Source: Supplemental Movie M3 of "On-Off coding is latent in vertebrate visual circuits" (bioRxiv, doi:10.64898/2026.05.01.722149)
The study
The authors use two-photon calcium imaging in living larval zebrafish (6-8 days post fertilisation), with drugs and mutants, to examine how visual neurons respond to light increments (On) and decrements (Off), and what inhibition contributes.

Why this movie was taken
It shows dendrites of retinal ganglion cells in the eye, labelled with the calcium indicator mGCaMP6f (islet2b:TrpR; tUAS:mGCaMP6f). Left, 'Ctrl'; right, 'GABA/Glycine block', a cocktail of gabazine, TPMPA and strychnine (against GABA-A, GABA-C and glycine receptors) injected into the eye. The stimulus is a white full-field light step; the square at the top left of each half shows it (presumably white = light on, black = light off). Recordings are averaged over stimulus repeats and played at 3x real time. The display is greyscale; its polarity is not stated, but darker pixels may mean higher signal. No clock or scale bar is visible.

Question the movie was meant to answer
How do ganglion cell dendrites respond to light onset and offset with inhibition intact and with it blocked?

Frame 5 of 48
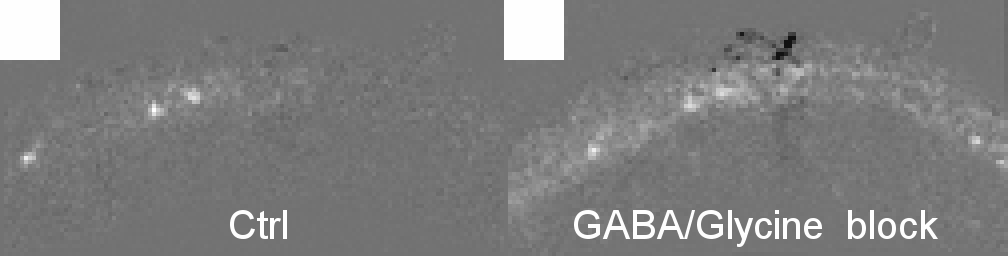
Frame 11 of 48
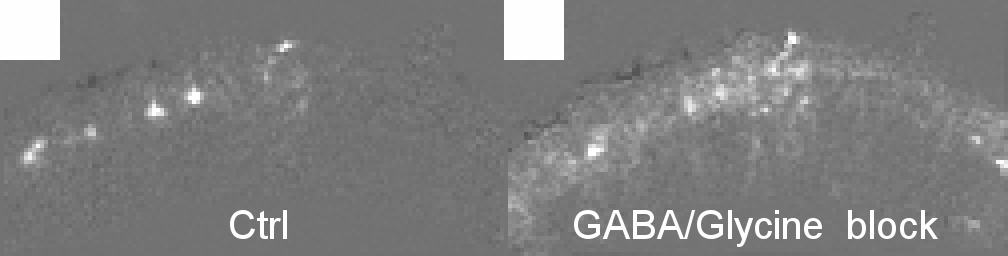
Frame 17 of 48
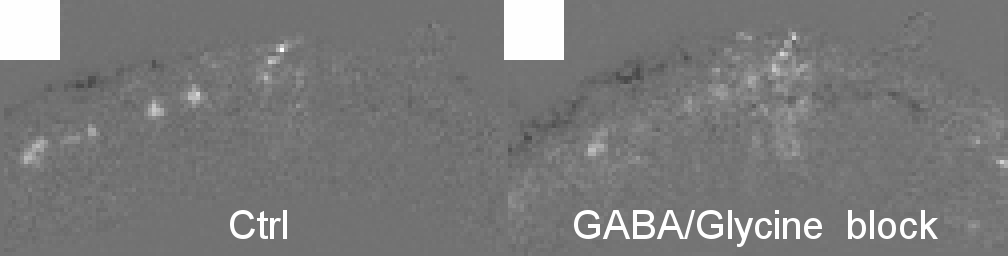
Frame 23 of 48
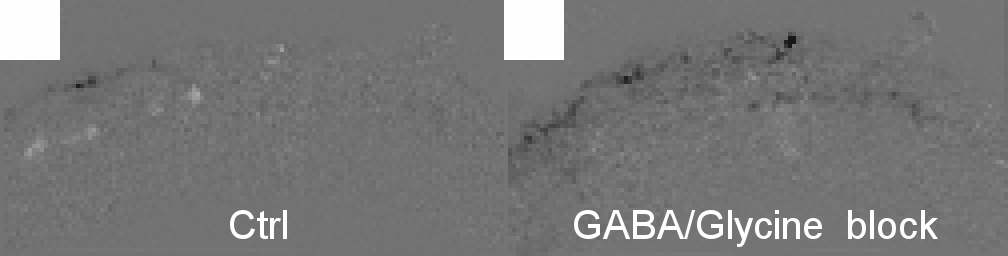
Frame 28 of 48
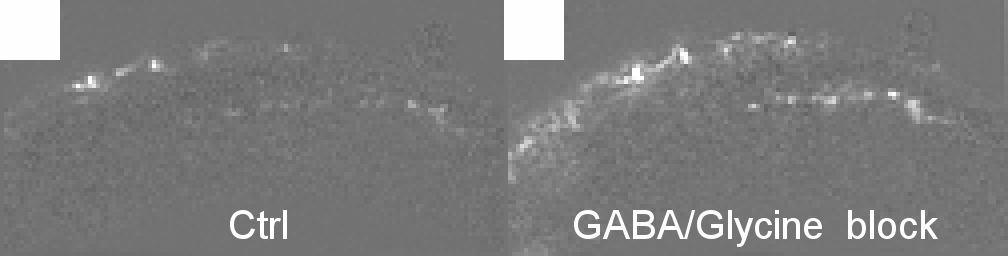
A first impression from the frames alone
Response polarity seems to change along the retina as well as with depth: the deeper Off layer begins abruptly under the crest, near the depth of the near flank's On hot spots. Frames: at light onset (frames 5-13) the near flank has On foci beneath its outer margin. At offset (frames 27-31) a thin Off line starts under the crest, close to the depth of those foci, and runs only along the far flank. The strong outer Off layer occupies the near flank and crest, so the two Off layers nearly complement each other along the arc. Under block, a thin On line on the far flank (frames 9-14) appears just outside the later Off line, giving an Off layer inside an On layer. Knowledge: the simple scheme puts Off strata outside On strata, although larval zebrafish retina is known to vary regionally. Inference: this could be a regional change in bipolar or ganglion cell types. An oblique optical section or one sparsely labelled cell type could look the same. The pattern persists under block, so GABA and glycine receptors do not seem to create it.

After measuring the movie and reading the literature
A second, deep Off layer in fish retina
In one strip of one larval zebrafish retina, a thin line of ganglion cell dendrites that responds when light goes off lies deep in the tissue along one side only, where light-on responses are expected; deep Off signals and regional differences are both already known in this animal.

Ganglion cell dendrites are expected to respond to light offset in the outer inner plexiform layer and to light onset deeper down. In this one field the order breaks along one side. The near flank has an outer Off layer with On foci beneath it. From under the crest a second, thin Off line runs along the far flank at a median depth of about 0.72 (control) or 0.78 (block), close to or deeper than the On foci. Deep Off pixels occur in 39 of 56 far columns and 13 of 53 near columns in control, and in 37 of 56 and 11 of 53 under block. The swap between flanks holds when the fitted layer borders are shifted. It is not complete: outer Off overlaps the line at the crest under block, and reappears at the far edge in control.

The line decays faster than the near outer layer (36% against 59% of peak left in control, 39% against 60% under block). On signal flanks it on both sides in 30 of 37 columns under block, but in only 8 of 39 in control. This disfavours an oblique view of the outer layer, though only adjacent planes could exclude it. The line is not uniform: in control, 16 of 19 crest pixels also carry On signal, against 3 of 25 at the far end. Blocking inhibition leaves the Off signal and adds On along nearly all of it (71 of 74 pixels).

What is seen is therefore a deep Off line in one field. Its cells, its inputs and any retinal map are untested. I favour one or a few transient Off or Off-dominated cells in an inner stratum, at about 60%, over a true regional change at about 20%. Bipolar movies M1 and M2 have scattered inner-border Off spots, but these lie deeper than most of the line, several are On-Off, and no panel switches between flanks.

The source paper half contains this. Fig 5 marks one inner-border Off spot (ROI 4) in another field, while pooled Fig 5G shows almost no control Off ROIs below 40% depth. Figs 2G, 3D and S2 contain a few deep Off bipolar terminals. Zhou 2020 already showed that the On-Off boundary moves across the eye and that a secondary UV-Off band exists, and Rosa 2016 that OFF terminals are dense in the innermost layer. What remains is one new example.

A caution: the stimulus square turns black at frame 31, but Off responses start at frame 25-26, so the marker seems about five frames late.

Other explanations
1. True regional change in bipolar or ganglion cell types along this arc (about 20%). For: Zhou 2020 found that the On-Off boundary varies strongly around the eye. Against: outer Off reappears at the far edge; no such switch in 5 usable bipolar panels; one field only. A sparsely sampled regional type would look the same.
2. Outer Off layer cut obliquely or folded inwards (about 10%). Against: both exist at the crest in block at separate depths with On between, and the decays differ in both conditions. Adjacent planes are needed and missing; decay could vary within one layer.
3. Colour-opponent response to the white step (about 5%). For: UV-On/long-wavelength-Off bipolar signals predominate next to the ganglion cell layer; Zhou 2020 finds a secondary UV-Off band outside the strike zone. Against: UV-opponent ganglion cell dendrites mostly lie above the IPL midline. Untestable with white light.
4. Axon or soma membrane at the cell layer border (about 4%). For: at the crest the line is at about 0.85-0.95. Against: further out it is at about 0.6-0.7.
5. Noise, drift or display artefact (about 1%): seen in both halves, with residual shift about 1 px. The movie appears mean-subtracted (inferred), which cannot create a rise at light offset.

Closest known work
Nearest: PMC7416113 (Zhou 2020; opened by passages). Same islet2b mGCaMP6f approach and age; the On-Off boundary varies across the eye, Off covering much of the IPL dorsally and about 10% ventrally, and outside the strike zone much of the red/green On band becomes a secondary UV-Off band. Same: regional polarity and a secondary Off band. Left as new: one example of a single thin deep Off line taking over along an arc as the outer Off layer thins, with its response under inhibition block.
PMC4848346 (Rosa 2016; opened): two zebrafish OFF bipolar groups densest in layer 6 beside ON terminals. Same: deep Off. Differs: terminals, no eye region.
PMC8669161 (spectral inference 2021; opened): polarity violations of On-Off lamination, UV-On/long-wavelength-Off next to the ganglion cell layer, many ventro-temporal. Differs: coloured light, bipolar terminals.
PMC2647910 (abstract only): at least nine IPL sublaminae at 5 days.

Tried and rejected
Withdrawn after re-checking: 'the line is almost pure Off in control' (16 of 19 crest pixels carry On signal; true mainly at the far end). Rejected: noise or display artefact; bright/dark polarity doubt; strict complementarity (crest overlap, far-edge outer spot); 'pattern unaffected by inhibition block' (On signal is gained). Disfavoured, not excluded: outer layer bending inwards. Failed or limited: border fit in the control half (block borders used, then shifted to test robustness); On on both sides in control (8 of 39 columns only); regional switch in bipolar panels (none seen); depth match between bipolar spots and the line (poor). Literature: 7 searches, no opened paper describes exactly this line.

